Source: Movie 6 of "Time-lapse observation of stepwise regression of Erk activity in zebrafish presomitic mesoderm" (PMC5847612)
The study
The authors use a FRET biosensor to film Erk activity in the presomitic mesoderm (PSM), the tissue that segments into somites, in living zebrafish embryos with or without a working segmentation clock.

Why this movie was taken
It is the clock-deficient counterpart of a control tracking movie. The embryo was injected with mRNA for a nuclear Erk biosensor and morpholinos against the clock genes her1 and her7, mounted laterally and imaged by confocal from about the 8-somite stage at 28.5 °C. Both panels show the FRET/CFP ratio (higher means more Erk activity): left, 8-colour heat map, red high to blue low; right, 3-colour map, red high, white intermediate, blue low. Dots (white left, green right) mark manually tracked anterior boundary cells of somite 13 and of the forming somite (future somite 14). Time is reversed: the printed clock (h:min) runs from 02:15 back to 00:00, 5 min per frame. No scale bar is visible in the frames supplied.

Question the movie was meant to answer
When somite boundary cells are followed back in time, where do they lie relative to the pattern of Erk activity?

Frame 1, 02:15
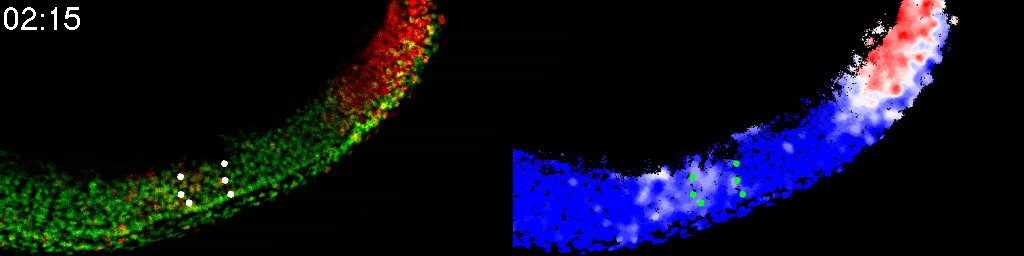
The presomitic mesoderm (PSM) matures as the tail extends: cells leave the posterior PSM, come to lie progressively further anterior and finally separate into somites. In other work, Fgf made at the tail end keeps Erk active and cells immature posteriorly; where signalling falls, cells become competent to form a boundary. The Her1/Her7 oscillator normally gives this process its rhythm, probably partly by making the Erk border retreat in regular steps (PMC6361423). With both genes knocked down, segments still form, but irregularly. The experiment asks whether future boundary cells still share a consistent position relative to the Erk border.

Because time runs backward, this is the latest state. The biosensor reports strong Erk activity in posterior PSM toward the tail, falling through an intermediate zone somewhat longer than one segment to a long, low-activity anterior PSM. Erk is weakly active again, in patches, around the newest somites. The somite 13 boundary cells lie within this second domain, and those of future somite 14 at its posterior edge, against the quiet PSM. So the posterior-high Erk pattern exists without a normal clock, and both sets of cells now lie well anterior to the main border. One frame cannot show whether that border moves smoothly or in steps.

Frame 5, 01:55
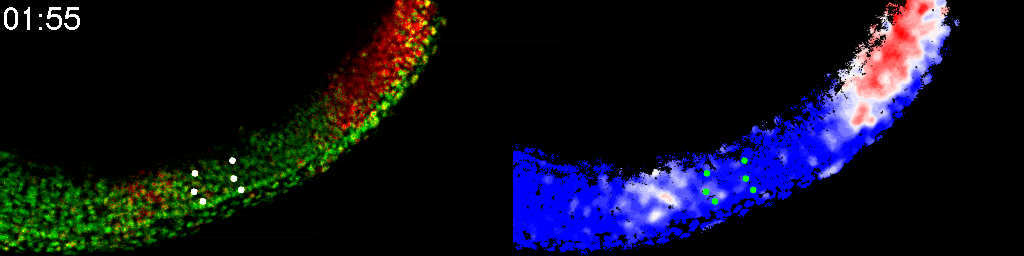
Read forward, from 01:55 to 02:15, the newest segments are switching Erk back on weakly while slightly older tissue ahead of them loses it. At 01:55 the somite 13 boundary cells sit at the posterior fringe of the anterior Erk domain, and those of future somite 14 in the quiet PSM. Over the next 20 minutes the cells between the two sets gain weak, patchy activity, until the fringe just touches the somite 14 cells. Meanwhile the domain's brighter core fades, so the domain as a whole dims as it shifts tailward. Because the tracked cells drift slightly anteriorly at the same time, this looks like new activation rather than active cells moving in; its trigger is unknown, perhaps local signalling linked to somite formation.

In the tail, the main border retreats posteriorly by about a third of a segment as strongly active cells at its anterior edge lose activity, probably as they receive less Fgf. The uneven edge shows no clear single jump, but the interval is too short to distinguish smooth from stepwise retreat. Both tracked sets remain well anterior to this border, so their possible passage across it must be sought earlier.

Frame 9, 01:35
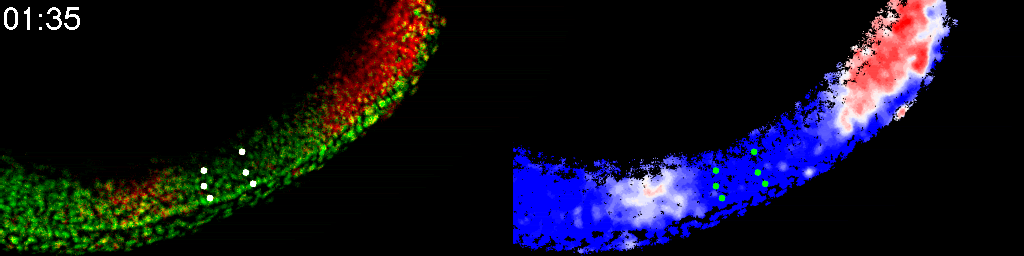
Read forward, from 01:35 to 01:55, the maturing PSM cells leave the tail's Erk-active zone further behind. At 01:35 strong activity runs without a break to the main border, and over the next 20 minutes this anterior part fades to intermediate levels, leaving a still-active island. The loss is ragged, and the border as a whole retreats only about a quarter of a segment, with no clear jump of the whole front. That suggests cells shut Erk off at slightly different times, probably as Fgf falls. Twenty minutes is less than one normal clock cycle (about 30 minutes), so this does not exclude steps.

At 01:35 the somite 13 boundary cells lie in quiet tissue just behind the anterior Erk domain. They drift anteriorly toward it and begin to gain faint activity only around 01:50 to 01:55, so reactivation follows a low-Erk phase. The domain is not standing still: its anterior flank loses about half its activity and its core weakens, so the remaining activity lies further tailward. The future somite 14 cells keep their spacing behind and stay quiet; their distance from the main border grows through both their drift and its retreat. Neither set has yet been traced back to that border.

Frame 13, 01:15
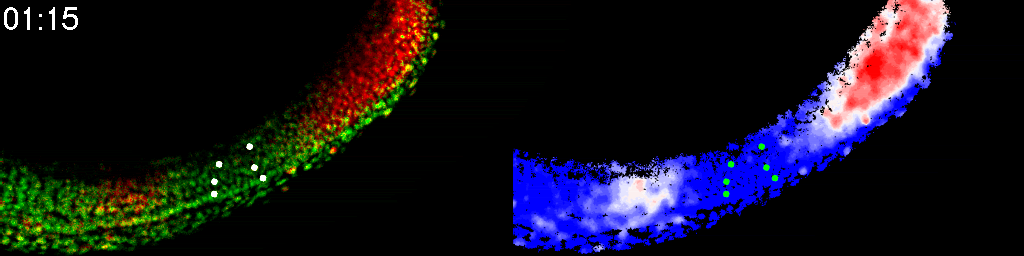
Read forward, from 01:15 to 01:35, cells at the anterior edge of the tail's Erk-active zone keep shutting Erk down, probably as Fgf reaching them declines. The weak fringe, which at 01:15 comes within about half a segment of the future somite 14 cells, withdraws by nearly a segment, and intermediate activity by about half a segment, while the strongest cells hardly change. Part of this withdrawal is abrupt: between 01:15 and 01:25 the middle of the gradient drops back as a cluster at its front becomes isolated and fades. This could be a step, or one of the local fluctuations seen at this ragged border, where small clusters split off and rejoin within minutes. It is not a jump of the whole front, and the 01:55 island may likewise be partly fluctuation.

Both tracked sets are already in quiet tissue at 01:15, drifting anteriorly with similar spacing, so the crossing, if any, is earlier. The anterior Erk domain extends posteriorly toward the somite 13 cells as they approach it, prolonging the reactivation trend. Those three cells also realign more squarely across the body axis, perhaps as their boundary takes shape, although manual tracking error could contribute.

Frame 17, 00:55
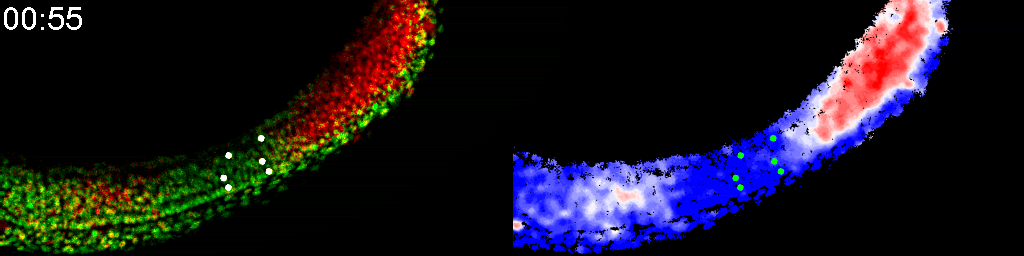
Read forward, from 00:55 to 01:15, the future somite 14 cells emerge from the foot of the tail's Erk gradient into the quiet PSM. At 00:55 they are already low, but weak activity begins almost beside them and intermediate activity about half a segment away. Twenty minutes later the intermediate cells are about one and a half segments away, mainly because the border retreats more than twice as far as the cells drift anteriorly. Different levels of the gradient retreat at different moments, so no single jump stands out. The cells' shut-off is probably only slightly earlier, consistent with cells losing the reach of Fgf. The somite 13 cells, one segment ahead, are already well inside the low-Erk zone, so the two sets seem to follow the same path, offset in time.

In the anterior domain, weakly active cells ahead of the core quieten, mostly before 01:10, while the core brightens somewhat and, with the posterior edge, shifts toward the tail. The tracked cells move the opposite way, so this pattern probably passes from cell to cell as segments mature, with reactivation perhaps only transient.

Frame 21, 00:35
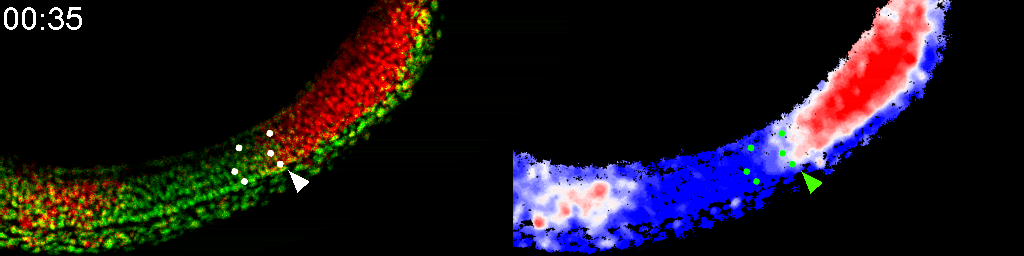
Read forward, from 00:35 to 00:55, the future somite 14 cells switch Erk off, confirming the recent shut-off inferred earlier. At 00:35 all three lie in intermediate activity, against the anterior edge of strong Erk activity, where the authors' arrowhead points. They dim by stages, reaching low activity by 00:50 to 00:55. They drift anteriorly while the strong border retreats about twice as far, so most of the separation comes from cells losing activity rather than moving out, probably as Fgf falls and phosphatases outpace its input.

The border withdraws over several frames without one dominant jump, so without Her1/Her7 the crossing looks graded here, though this is less than one normal cycle. The somite 13 cells are already quiet at 00:35, as expected one segment ahead; their own crossing is not yet seen.

In the anterior domain, the more anterior cells lose their stronger activity while the posterior edge extends tailward, supporting a pattern that passes between cells.

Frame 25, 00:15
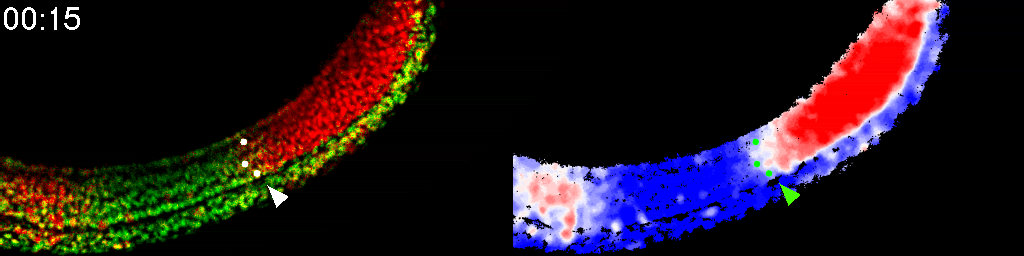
Read forward, from 00:15 to 00:35, the somite 13 boundary cells switch Erk off, making the crossing missing from earlier notes. At 00:15 they lie at the anterior edge of strong tail activity, in intermediate signal beside the arrowhead. They dim over about 15 to 20 minutes and are low by 00:35. The border retreats roughly three times as far as the cells drift anteriorly, about two thirds of a segment, so cells at the edge are mainly losing activity, probably as Fgf input falls, rather than leaving the zone. The highest activity deep in the tail also begins to shrink back.

The future somite 14 cells reach the equivalent position about 20 minutes later, at 00:30 to 00:35. Two successive boundaries thus map to the same place on the Erk pattern despite her1/her7 knockdown. The border withdraws unevenly: its middle level drops back sharply between 00:20 and 00:25, while weaker levels follow a few minutes later. This could be a small step or a ragged continuous retreat, and two segments cannot establish how regular the timing is.

The anterior domain's posterior edge spreads tailward against cell drift, continuing the reactivation trend.

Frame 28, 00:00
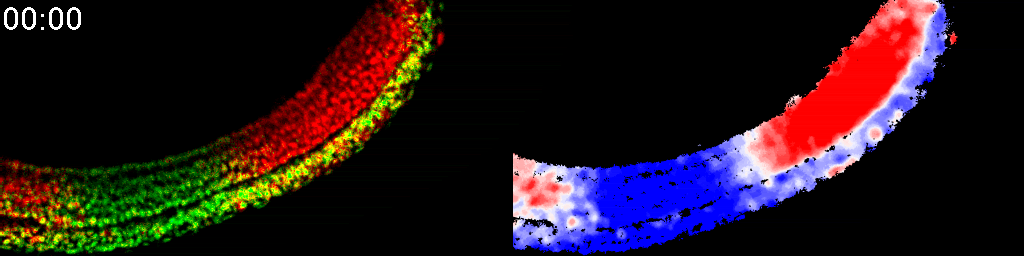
Read forward, from 00:00 to 00:15, the tail's Erk-active zone pulls back and begins to release the somite 13 boundary cells. At 00:10 all three sit in the intermediate band at the anterior edge of strong activity, and by 00:15 all three have dimmed together, so their shut-off is already under way. Before 00:10 they are untracked; extrapolating their drift, they probably lay just inside the strongly active zone at 00:00. The border moves little in the first five minutes, then about twice as fast, too briefly to judge steps, probably as Fgf input falls.

Both future boundaries thus trace back to the same Erk border, about 20 minutes apart. Without Her1/Her7, boundary cells still pass this border in order, but any maturing PSM cell would eventually do so, and this embryo alone cannot show what the clock adds.

The anterior domain's weak fringe again spreads tailward. Erk activity also withdraws toward the tail in the tissue dorsal to the PSM, probably neural. In other zebrafish embryos, Erk in the caudal neural tube has an anterior limit similar to that of the PSM (PMC6337290), so both tissues may be following one retreating signal.

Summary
PSM cells mature as they leave the tail: Erk falls, boundaries form, and Erk later rises again around new somites. Fgf, known from other work as the upstream signal, probably sustains the posterior Erk. Without Her1/Her7 this pattern persists throughout. Read forward, strong tail activity retreats from the start, faster after about 00:05, and unevenly. Somite 13 boundary cells lie at its anterior edge around 00:10 to 00:15 and are quiet by 00:35. The future somite 14 cells reach the equivalent place 20 minutes later, at about 00:30 to 00:35, and are quiet by 00:50 to 00:55. Both sets then drift anteriorly through low-Erk PSM. Because the border retreats two to three times as far as they drift, shut-off within cells dominates early on. Meanwhile the anterior domain's edge spreads tailward while its older part fades; by 02:15 weak activity includes the somite 13 cells and just reaches the somite 14 cells. Each cohort thus passes from high to low Erk, with at least somite 13 then regaining some activity.

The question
Traced back, both sets lie at the anterior edge of the tail's strong Erk activity, in the intermediate band: somite 13 at 00:10 to 00:15, somite 14 at 00:30 to 00:35. The 00:35 frame, with its arrowhead, shows this best; by 00:55 the somite 14 cells have left. In the control tracking movie, boundary cells trace back to the same band, 30 minutes apart. The position is therefore shared with and without the clock, while the interval differs, though this compares one embryo of each kind. Its meaning is less clear, because any maturing PSM cell would eventually meet this border and no non-boundary cells were tracked. Nor can the border's motion be called smooth: in the companion movie of this embryo, the authors' markers pause and then jump about half a segment at uneven intervals, whereas different levels of the gradient retreat at different moments and show no whole-front jump, in the control as well. Modelling without the clock predicts irregular steps (PMC6361423).

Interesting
First, the posterior edge of the anterior Erk domain moves tailward while cells drift headward, so the low-Erk zone travels with roughly similar length. Newly maturing cells may reactivate Erk through local signals. I am fairly confident of the movement, not the cause; track single-cell ratios while briefly inhibiting Fgf receptors or Mek.

Second, border retreat slows to about half its early speed, mainly after about 01:15, while activity declines in both the tail and the anterior domain. The Fgf source may be declining, or growth slowing. Displayed biosensor brightness in the PSM falls too, so bleaching, dilution or focus may contribute; however, a border set at half the tail's own level retreats similarly, so the retreat itself is not just global dimming. Confidence is moderate for the change, low for its cause; image an Erk-insensitive biosensor and stain for phospho-Erk and fgf8 at matched stages.

Third, Erk in the probably neural tissue dorsal to the PSM drops early, largely by 00:35. It may follow the same retreating signal, since other work finds a shared anterior limit (PMC6337290), or reflect recovery from mounting stress. The tail PSM sits at the top of the display range early on, so it cannot show whether it fell in parallel. Confidence is low to moderate; use a neural marker, an unclipped scale and a varied delay before imaging.

